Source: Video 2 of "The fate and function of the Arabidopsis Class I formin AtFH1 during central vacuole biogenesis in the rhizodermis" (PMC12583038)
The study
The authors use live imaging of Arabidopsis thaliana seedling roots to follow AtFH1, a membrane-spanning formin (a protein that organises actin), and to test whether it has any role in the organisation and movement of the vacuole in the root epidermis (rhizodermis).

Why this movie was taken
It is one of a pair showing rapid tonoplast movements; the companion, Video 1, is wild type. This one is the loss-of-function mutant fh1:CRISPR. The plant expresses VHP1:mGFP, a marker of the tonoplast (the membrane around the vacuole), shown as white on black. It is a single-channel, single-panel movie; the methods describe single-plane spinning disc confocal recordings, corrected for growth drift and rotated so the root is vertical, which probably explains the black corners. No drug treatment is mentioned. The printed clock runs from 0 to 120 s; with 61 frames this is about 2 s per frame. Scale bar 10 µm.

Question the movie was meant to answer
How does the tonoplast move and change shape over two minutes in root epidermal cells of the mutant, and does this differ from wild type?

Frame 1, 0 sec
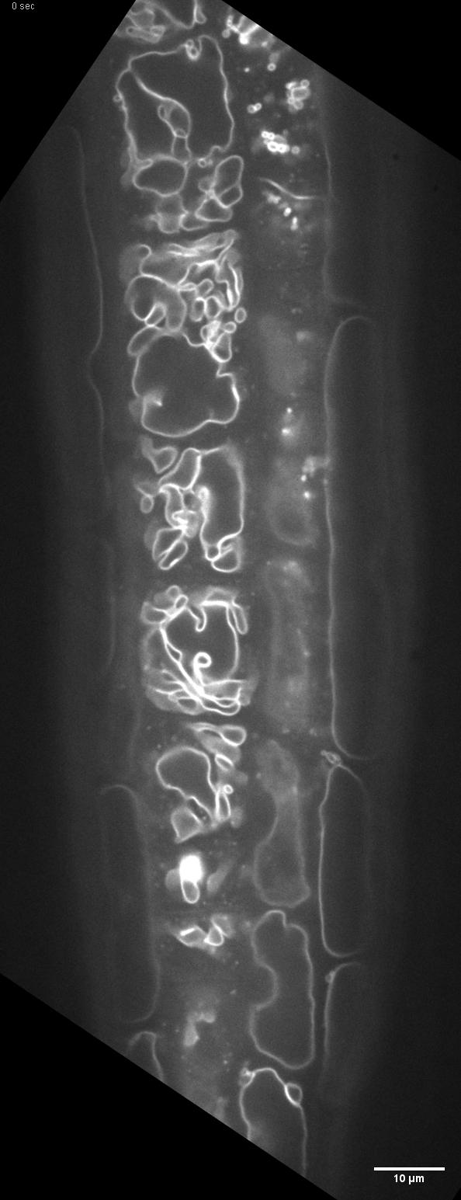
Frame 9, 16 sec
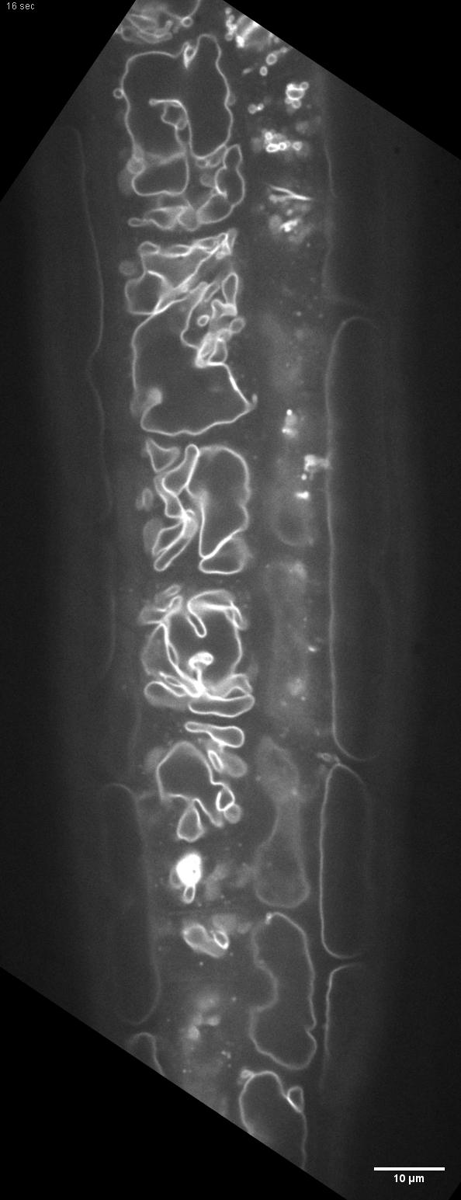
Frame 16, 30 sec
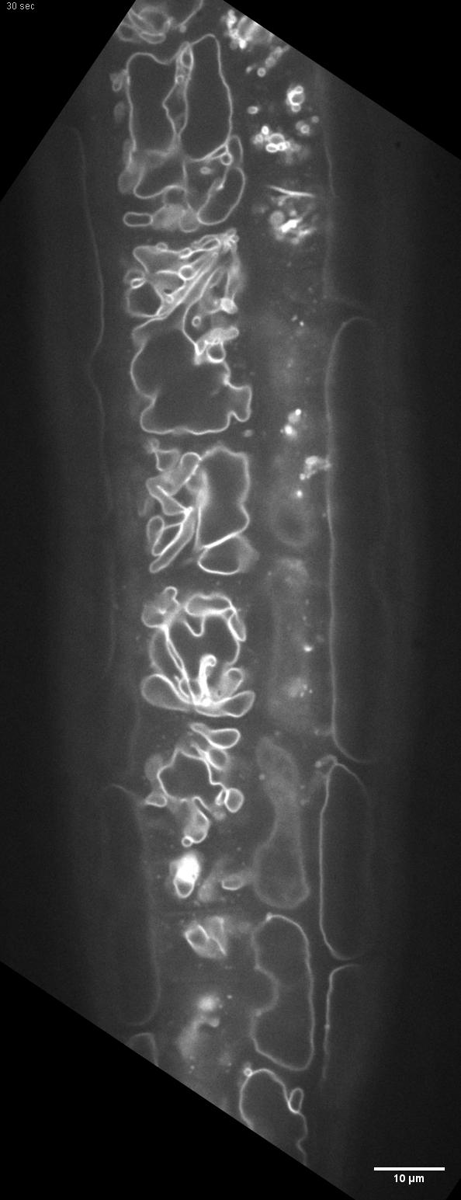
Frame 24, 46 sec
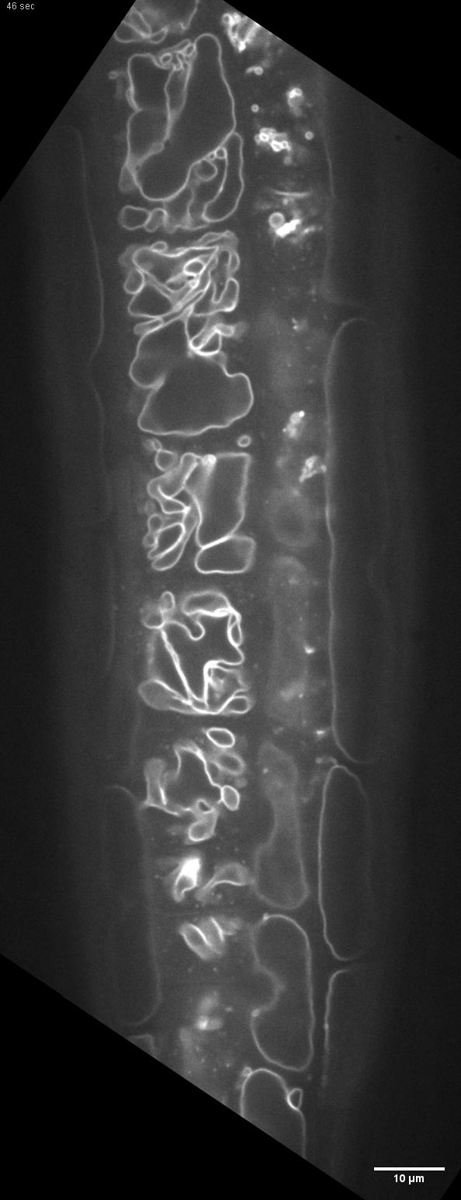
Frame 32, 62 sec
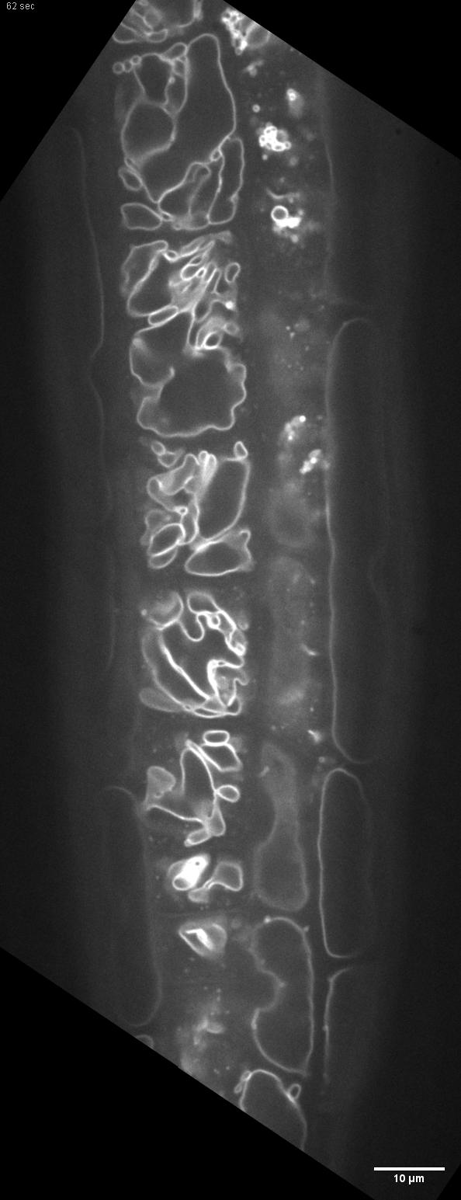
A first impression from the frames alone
Fast local remodelling sits inside a cell-scale layout that persists for two minutes. Individual folds are redrawn within seconds. Even so, the first cell keeps its lobes at its lower end, the second keeps its sheaf at its upper end with the large lumen below, and the third keeps its lobes on one flank with the large lumen opposite, from 0 to 120 s (seen). If the membrane were stirred freely, lobes and lumen should mix. A slower constraint probably holds the territories, such as a nucleus above or below the plane, stable actin anchors or dense cytoplasm (inference). AtFH1 is not needed for this persistence in this root. The notes describe the fast events but not this second, slow time scale.

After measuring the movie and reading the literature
Vacuole layout outlasts its folds, unevenly
In growing root cells the vacuole membrane is refolded within seconds; one of three named cells firmly keeps its overall layout for two minutes while the other two shift or lose theirs, neighbours in mutant and normal roots vary in the same way, and a hidden anchor is not needed to explain most of it.

The test that would settle the cause could not be run: this is a two-minute, single-plane, single-channel movie, without nucleus or actin. What follows separates what is seen from that.

In the root epidermis the vacuole is a folded, moving membrane system that later becomes one large sac. The first reader saw folds redrawn within seconds while three mutant cells kept small lobes and large lumen in the same places, and inferred a hidden slow constraint.

The simple description holds in 3 of 3 cells: the denser end or side keeps its sign in 61 of 61 frames. A stable layout holds in only 1 of 3. Fine folds lose most correlation by 30 s (R 0.36-0.38). At about 112 s, cell 2 keeps a coarse correlation of 0.89; cell 1 falls to 0.55 after its lumen pushes into the lobe end and withdraws; cell 3 falls to -0.21 as a partition crosses its lumen. Of the unnamed mutant cells, one is stable (0.77) and one is not (0.12). These values survive changes of threshold and mask, although a shift of up to 1.2 um recovers part of the loss in several cells (cell 3 to 0.41). In the wild-type movie 1 of 6 cells is stable and 1 rearranges outright.

Does persistence require a constraint? I stirred each first frame with random local flow, unanchored and tuned to that cell's own fine decay, at five flow settings. Cells 1 and 3 fell below the null mean in all five, so nothing need hold them. Two minutes is not long enough for free stirring to mix a cell of this size reliably. Cells 2 and 5 are less clear. With small, short-lived flow they match the null, but with larger or longer-lived flow they are more persistent than nearly all runs (cell 2 in two settings, cell 5 in three). This weakens my first, narrower null, and leaves pinning possible in those two cells. The multi-setting null covered 7 of 11 cells and is two-dimensional. Plateau fits do not decide.

That AtFH1 is not needed cannot be tested with one root per genotype; the paper reports higher residual correlation in fh1:CRISPR and a weaker trend in fh1-4.

The source paper already shows this file at 0 and 120 s with a kymogram in which large lumens remain, and plots a fast then slow fall in correlation. Latrunculin raises the correlation, so actin is not obviously the anchor. New here are only the split by spatial scale and the null. The general inference is not supported; pinning in a minority of cells is unresolved. Interest is low.

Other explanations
1. A real slow constraint in some cells (nucleus out of plane, actin anchors, dense cytoplasm), about 28%. For: cell 5 beats the unanchored null in 3 of 5 settings and cell 2 in 2 of 5 at the 1/10 level; the TTI paper notes a tonoplast-free region round the nucleus and strong Z-dependence. Against: both fit the null with small, short-lived flow; 2 of 3 named cells need no constraint; LatB raises correlation in the paper, so actin is not obviously the anchor.
2. Artefact (static outline, drift, focus), about 7%. For: box ROIs inflate coarse R (cell 4 0.65 boxed, a check, v 0.12 masked); some losses partly recover with a 1.2 um shift. Against: cell 2 stays 0.85-0.91 over 9 settings; the measure detects V1-4's rearrangement.
3. The mutant holds layout longer. The paper reports higher 120 s correlation in fh1:CRISPR (P=0.0075), and a weaker trend in fh1-4 (P=0.097, Fig S5B). My coarse values (mutant 0.55, 0.89, -0.21, 0.12, 0.77; wild type 0.28, 0.24, 0.72, -0.08, 0.22, 0.40) come from one root each and cannot test this.

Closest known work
Nearest: PMC12583038 (opened), the source itself; same cells and same type of correlation curve. Left as new: only the split by spatial scale and the comparison with an unanchored null, in 11 cells of 2 roots.
PMC12821817 (opened, passages): tonoplast-free region round the nucleus and strong Z-dependence; static images.
PMC6801981 (opened, passages): NET4A at constricted vacuole regions in the cell centre; overexpression condenses vacuoles round the nucleus; no persistence measurement.
PMC1190192 (opened, passages): tobacco tonoplast cavity and strands round the nucleus; different cells and timescale.
PMC11635288 (opened, passages): connected, dynamic vacuole network in root cells; connectivity, not layout.
PMC4411111 (search abstract only): fluctuating vacuoles and bulbs.

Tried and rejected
Box ROIs with coarse smoothing: inflated by outline and background, replaced by eroded masks (a check v 17). The first null, two flow settings: superseded by five settings, which removed my earlier claim that none of 11 cells beats the null. Largest-void tracking: usable for cell 2 only. Plateau fits: not decisive in 120 s. Phase correlation on outer tissue gave 6 px, but that is different tissue; the file itself moved 3-4 px. Best-shift matching: optimistic, optima often at the search edge, kept as a caveat.

